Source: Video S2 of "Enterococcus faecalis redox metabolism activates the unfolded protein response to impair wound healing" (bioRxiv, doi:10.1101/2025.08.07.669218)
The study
The authors ask how the bacterium Enterococcus faecalis affects host cells during wound infection, looking at the unfolded protein response (UPR, a response to endoplasmic reticulum stress) and at movement of skin cells in culture.

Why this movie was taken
It is a scratch wound assay on confluent human HaCaT keratinocytes, with a gap made by a pipette tip. Four labelled panels: top left, uninfected + DMSO (0.5%, solvent control); top right, infected + DMSO; bottom left, uninfected + IRE1i; bottom right, infected + IRE1i. IRE1i is 4µ8c (50 µM, added 1 h before infection), which blocks the RNase activity of the UPR sensor IRE1. Infected wells received E. faecalis (600 bacteria per cell) for 3 h; wells were then washed and given fresh medium with antibiotics before imaging. Brightfield, 10x objective, no fluorescent marker; the greys carry no reporter signal. The methods give one image every 30 min for 45 h; the analysis refers to 3 to 27 h post-infection. The span shown in this file is not stated, and no clock or scale bar is visible in the frames supplied.

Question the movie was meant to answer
How do the scratch edges and the cells beside them behave over time with or without infection, and with or without the IRE1 inhibitor?

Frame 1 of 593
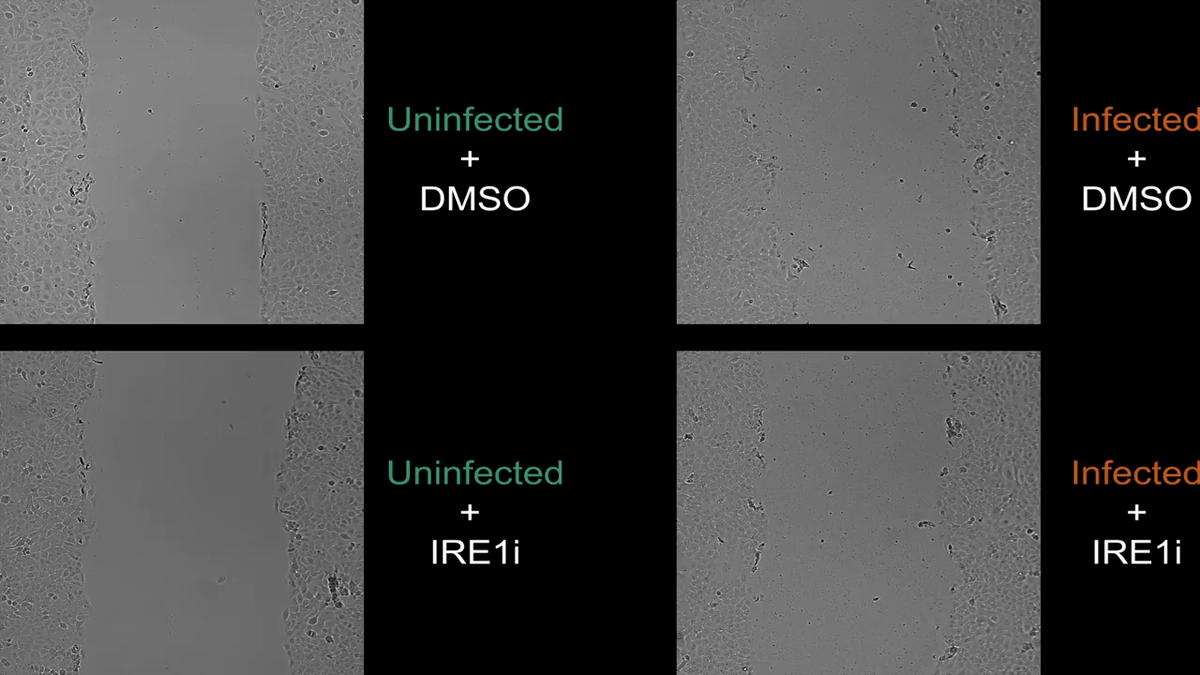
Four HaCaT keratinocyte sheets have lost their neighbours along a scratch, and none has yet visibly begun to close it. In each panel, tightly packed cells flank an open gap, with no broad lamellipodia resolvable at the margins. Dark clumps along the edges are probably cells torn or killed by the pipette tip.

In keratinocyte sheets generally, a free edge relieves contact inhibition: front cells extend Rac-driven, actin-rich lamellipodia, grip the substrate through integrins, and pull followers along through cadherin junctions. Proliferation can add cells later.

The experiment asks whether three hours of E. faecalis exposure changes this programme, and whether IRE1 is involved. IRE1 sits in the ER membrane; under stress its RNase splices XBP1 mRNA and degrades other transcripts. 4µ8c blocks that RNase, and the uninfected + IRE1i well shows what the drug does alone.

Infected sheets still look largely intact, so exposure has not stripped the monolayer. Fine specks litter their gaps far more than the uninfected ones; these are probably residual bacteria or debris, though brightfield cannot show whether they are alive. The infected + DMSO margins are more irregular, and starting gaps differ in width and angle, so each well's progress must be judged against its own start.

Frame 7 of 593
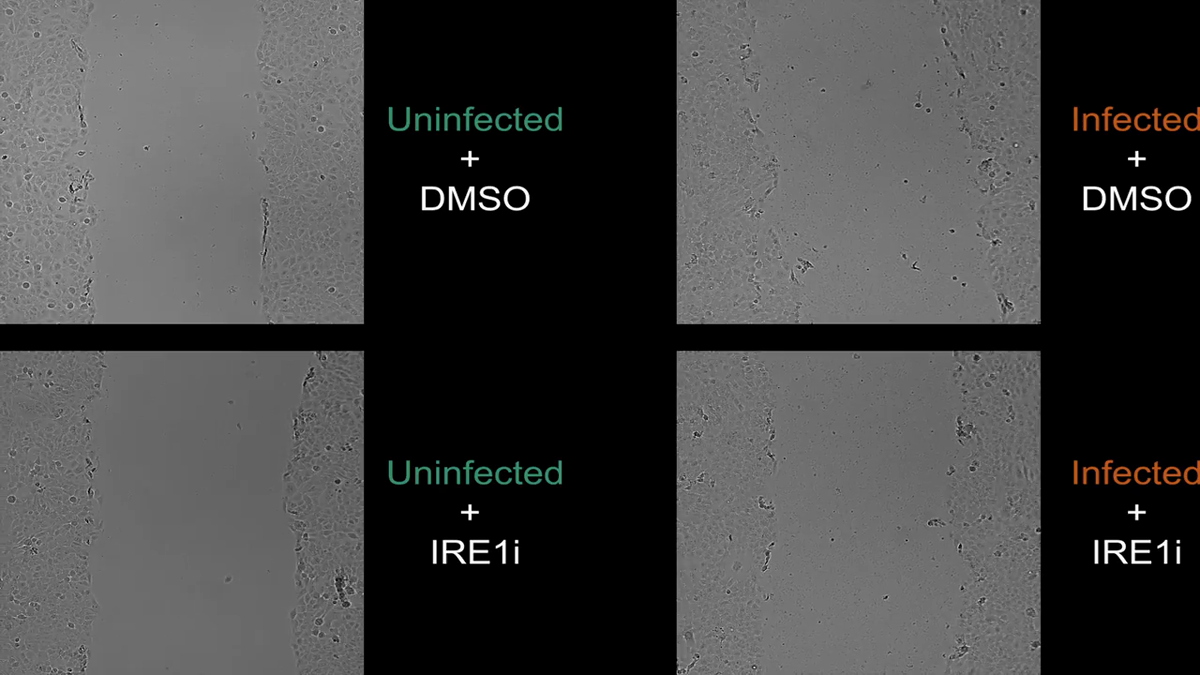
No keratinocyte sheet has advanced, but the infected + DMSO sheet may already be giving way. All four fields slip slightly between the first two images, most in the IRE1i wells, where margins and debris shift together; this is field displacement rather than migration. With that allowed for, gap width is steady in three wells, while both infected + DMSO margins sit back by up to half a cell width and the gap is about 2% wider. A few cells in that well's left flank, near the lower margin, have darkened. The picture has advanced by one acquisition, about 30 minutes.

A lag before advance is expected here. In other scratched epithelia, front cells first reseal damage, receive calcium and ERK signals, and polarise their actin before the sheet moves detectably. These steps may be under way, but brightfield at 10x cannot show them. The dark clumps remain along the margins, consistent with damaged cells still stuck to the sheet.

Elsewhere the flanking cells stay packed, without obvious rounding or detachment. The early recoil fits loss of spreading or grip at the infected edge, but it is close to the limit of what can be resolved. IRE1 inhibition has produced no visible difference yet.

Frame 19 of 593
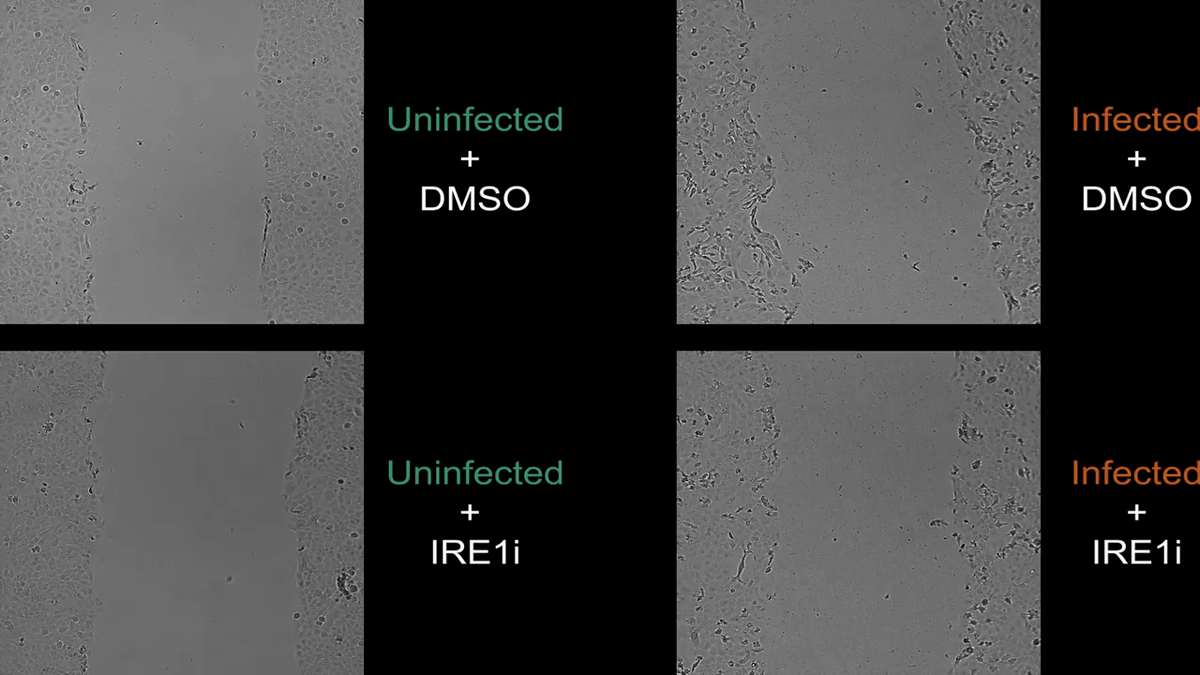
The infected keratinocyte sheets are losing their cohesion, while both uninfected sheets stay packed. In infected + DMSO, cells contract into dark, angular, spindly shapes with spaces opening between them, most strikingly beside the lower part of one margin but also in scattered cells along the opposite margin within the same half hour. The change then thickens through both flanks. The margins pull back with it, so this gap is about 5% wider than at the start, by roughly half to one and a half cell widths along most of each edge. Infected + IRE1i cells follow more patchily, mostly as scattered shrunken clumps, with more cobblestone sheet remaining and no clear retraction of the edge.

Contraction with neighbours separating suggests that actomyosin tension is outpacing weakened adhesions, or that the cells are being injured or dying. Brightfield cannot separate these. Because bacteria were washed off and antibiotics added, probable causes are delayed damage from the earlier exposure or surviving bacteria; in other HaCaT work, E. faecalis persisted inside the cells despite antibiotics (PMC9017951). The milder change with 4µ8c could mean that IRE1 RNase contributes, but one field per condition cannot exclude well-to-well variation.

No gap has narrowed, so the infected sheets are being disrupted before closure begins.

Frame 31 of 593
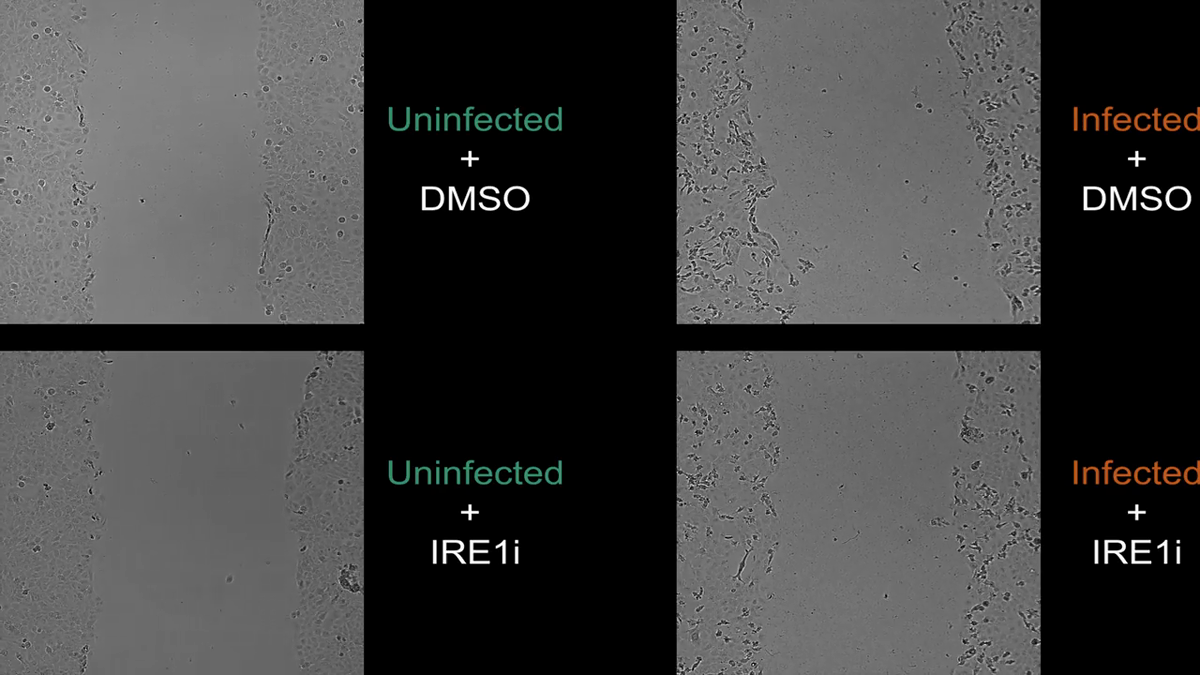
The infected keratinocytes are moving from retraction to compaction. In infected + DMSO, many of the spindly, angular cells of the left flank shorten into compact dark bodies, and the opposite flank also fills with small, dense cells. Pulling in the processes that still held the substrate suggests further loss of integrin adhesion under actomyosin tension. It could be early death or reversible rounding; only later detachment or respreading will tell.

Pale, flat cells remain between the dark ones, including broadly spread cells near the lower left margin. So some spaces I described as opening between cells probably hold thin, surviving cells, which could later rebuild the sheet.

In infected + IRE1i, dark clumps become more numerous, especially along the lower right flank, although more cobblestone persists. 4µ8c therefore does not prevent the injury; any protection is partial or a delay.

Uninfected sheets stay cohesive, and no margin has advanced. The infected + DMSO margins have instead slipped back further, leaving that gap about 8% wider than at the start, whereas the infected + IRE1i edges hold their place.

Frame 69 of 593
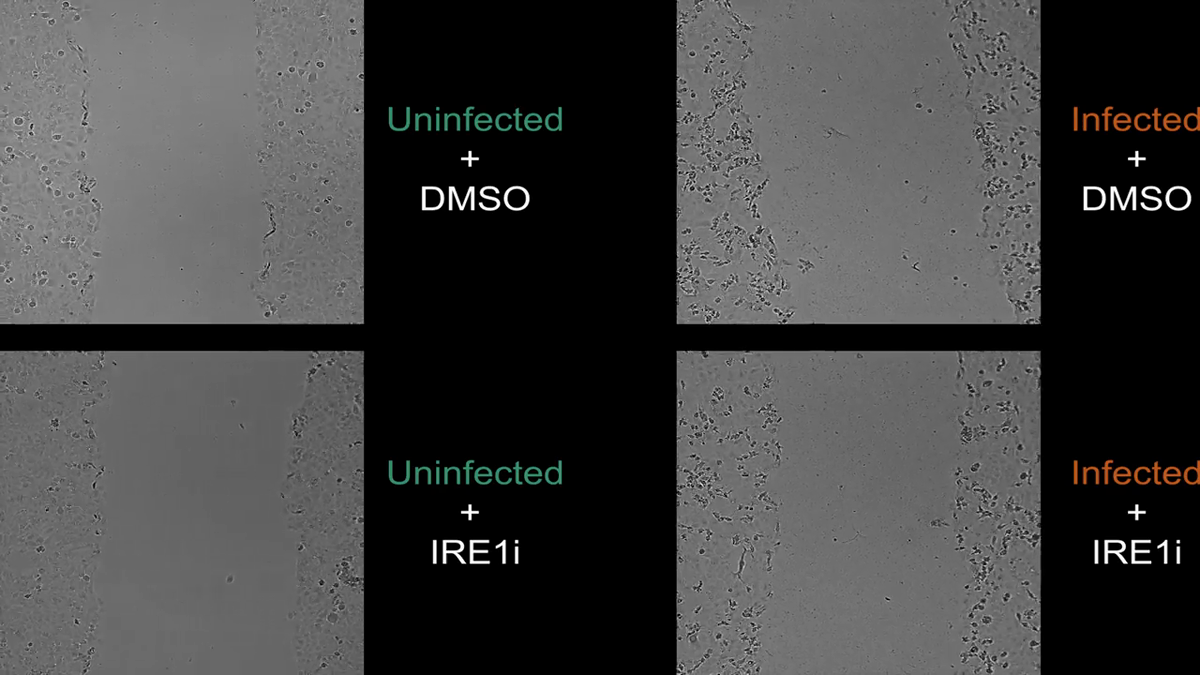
The infected keratinocytes continue to collapse in place, while the uninfected + DMSO sheet may be starting to close. In infected + DMSO, the stretched strands along the left margin shorten and break into separate compact bodies, as expected if the remaining processes and cell contacts fail under tension. Most bodies stay where they formed, so they remain attached. Their persistence without respreading makes injury or death more likely than brief rounding, but does not prove it.

Infected + IRE1i acquires more dark clusters on both flanks, and its difference from infected + DMSO is narrowing. This fits delayed or partial protection by 4µ8c better than lasting protection, if the drug protects at all. Pale flat cells survive between the clusters in both wells, yet they have not rebuilt a front.

In uninfected + DMSO, pale cells extend slightly beyond the old margins, probably through early lamellipodial spreading. Uninfected + IRE1i shows little measurable advance, too early to call inhibition.

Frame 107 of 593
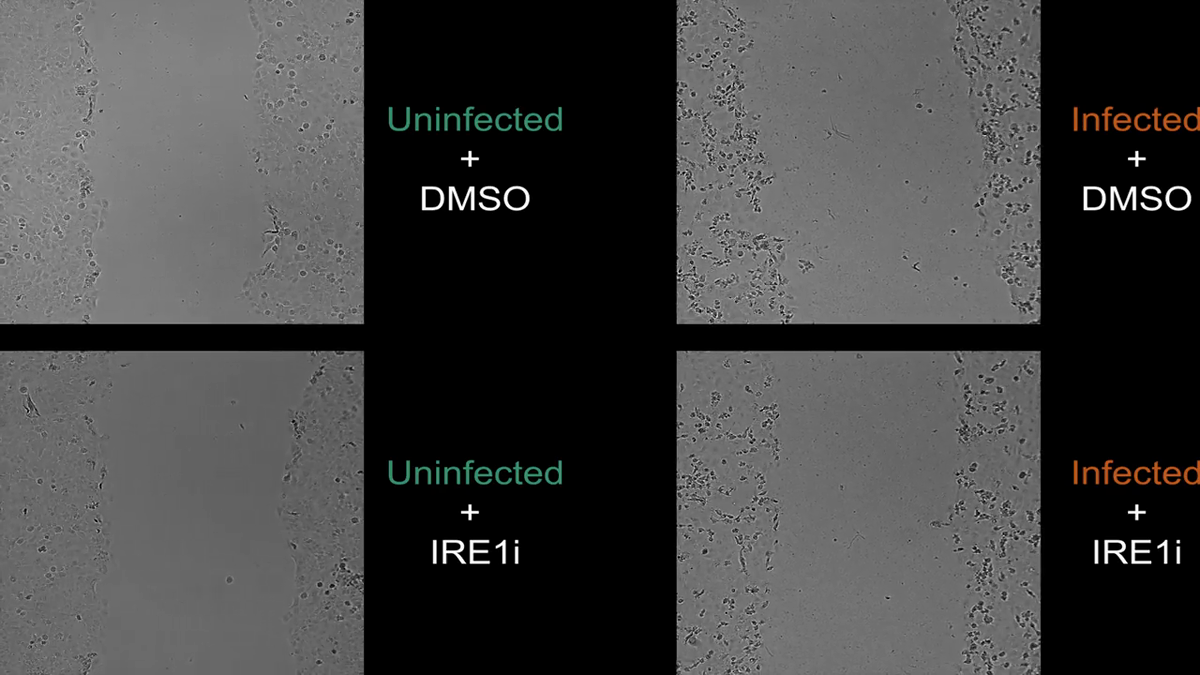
Both uninfected sheets are now closing, slowly, while the infected sheets stay stalled. In uninfected + DMSO, front cells spread past the dark wound debris, most clearly along the upper and middle left margin and at the bottom of the right one, so that clumps which once marked the edge now lie within or behind it. Uninfected + IRE1i also narrows a little from both sides, so blocking IRE1 RNase does not prevent healthy keratinocytes from starting to migrate. The fronts bulge unevenly but remain continuous, as expected when leading lamellipodia pull while cadherin junctions hold followers together.

In infected + DMSO, the collapse has slowed: the remaining angular cells become somewhat more compact, but most dark bodies keep their positions. Infected + IRE1i looks similar, and neither margin has advanced. Pale cells persist between the bodies without forming a front. Dead or immobile cells still attached there may obstruct them, or earlier exposure may have impaired their motility; brightfield cannot distinguish these. 4µ8c has not restored closure so far.

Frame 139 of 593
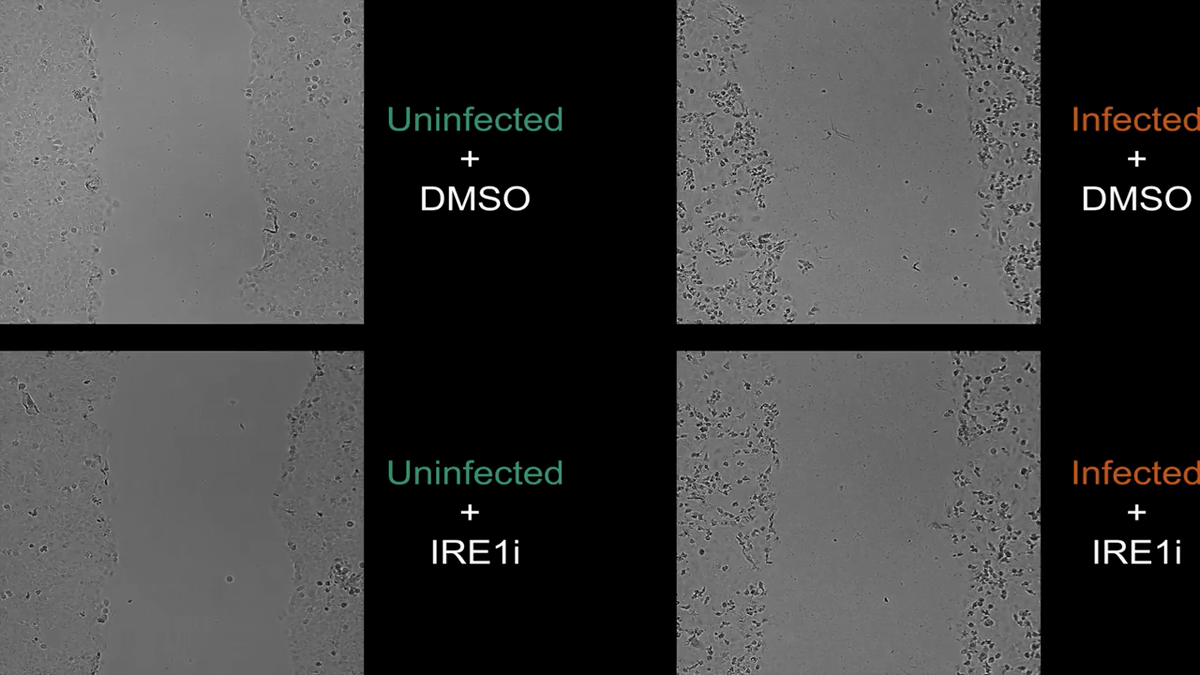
The uninfected keratinocytes keep closing their gaps as continuous sheets, while surviving cells in infected + DMSO begin to rearrange around the compacted ones. Both margins creep inward in each uninfected well, only slightly over this interval, so healthy cells still migrate with IRE1 RNase blocked. Their flanks look flatter, with fewer rounded cells, as expected if cells spread to supply the front, though focus could contribute.

In infected + DMSO, dark bodies gather into tighter clusters on the left flank and pale patches widen between them. Pale flat cells show in the notch of that margin and along parts of the opposite one, slightly beyond the dark bodies. Survivors are probably spreading and sweeping dead or weakly attached neighbours together; detachment of bodies could also open these patches. A small clump now lies just off the lower left margin, so some bodies are no longer firmly held.

Infected + IRE1i changes less and its margins remain stalled, so 4µ8c gives no visible migration advantage here.

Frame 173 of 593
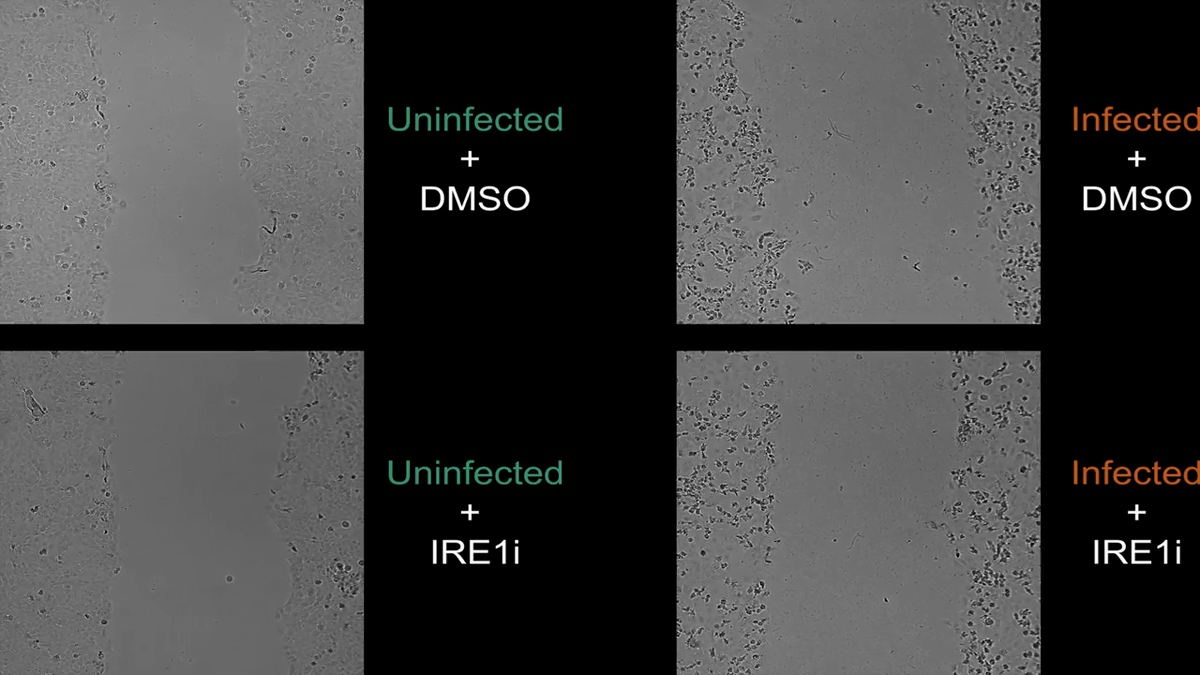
The uninfected keratinocytes keep advancing as continuous sheets, while infected cells compact further and those in infected + DMSO show a first hint of forward creep. In uninfected + DMSO, the lower right front has moved past the dark wound debris, which now sits inside the sheet. Leading cells are probably crawling under or around this dead material while junctions hold followers in line. Both uninfected + IRE1i margins also creep inward by a small amount, so closure still does not depend strictly on IRE1 RNase.

In infected + IRE1i, remaining elongated cells along the left margin shorten into separate, compact bodies, making this flank resemble infected + DMSO more closely. This further supports delay, at most, rather than lasting protection by 4µ8c.

In infected + DMSO, the upper left cluster tightens, and a few small bodies appear in the gap and change position. They are probably loosened cells or fragments, though isolated crawling cells remain possible. Pale cells persist in the notch and at the right margin, and parts of both edges have crept inward by less than a cell width after hours without net movement. Survivors are probably beginning to push forward, but the gap is still wider than at the start.

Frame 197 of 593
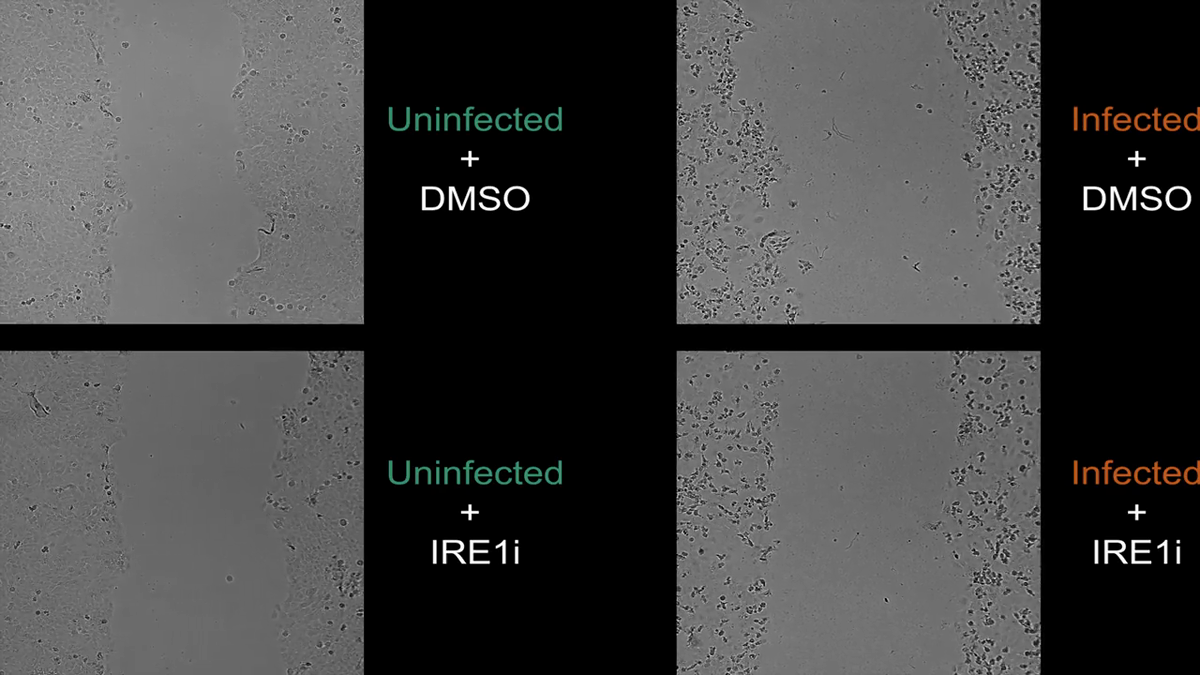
Both uninfected sheets are still closing, and in uninfected + IRE1i the movement clearly extends behind the front. A dark debris clump well inside its left flank rides toward the gap while specks on the open floor stay put, so the follower cells carrying it are moving with the sheet rather than the front cells merely spreading. Such follower movement usually depends on tension passed through cadherin junctions, with followers also crawling themselves. The flanks of uninfected + DMSO flow toward the gap in the same way. Both margins edge inward in each well, so collective movement persists with IRE1 RNase blocked. In uninfected + DMSO, the stretch of right front between two debris-laden parts lags as a smooth concave arc, perhaps because the debris there slows the leading cells.

Infected + DMSO is no longer fully stalled. Its gap narrows by about another 2%, and on the right flank the dark bodies and the pale cells between them shift slightly toward the gap together, so surviving cells are probably carrying dead or immobile neighbours forward. One small body beside the left margin shifts toward it early, then stops, as expected of a loosened cell or fragment resettling. In infected + IRE1i, the bodies hold their positions and the edges do not advance.

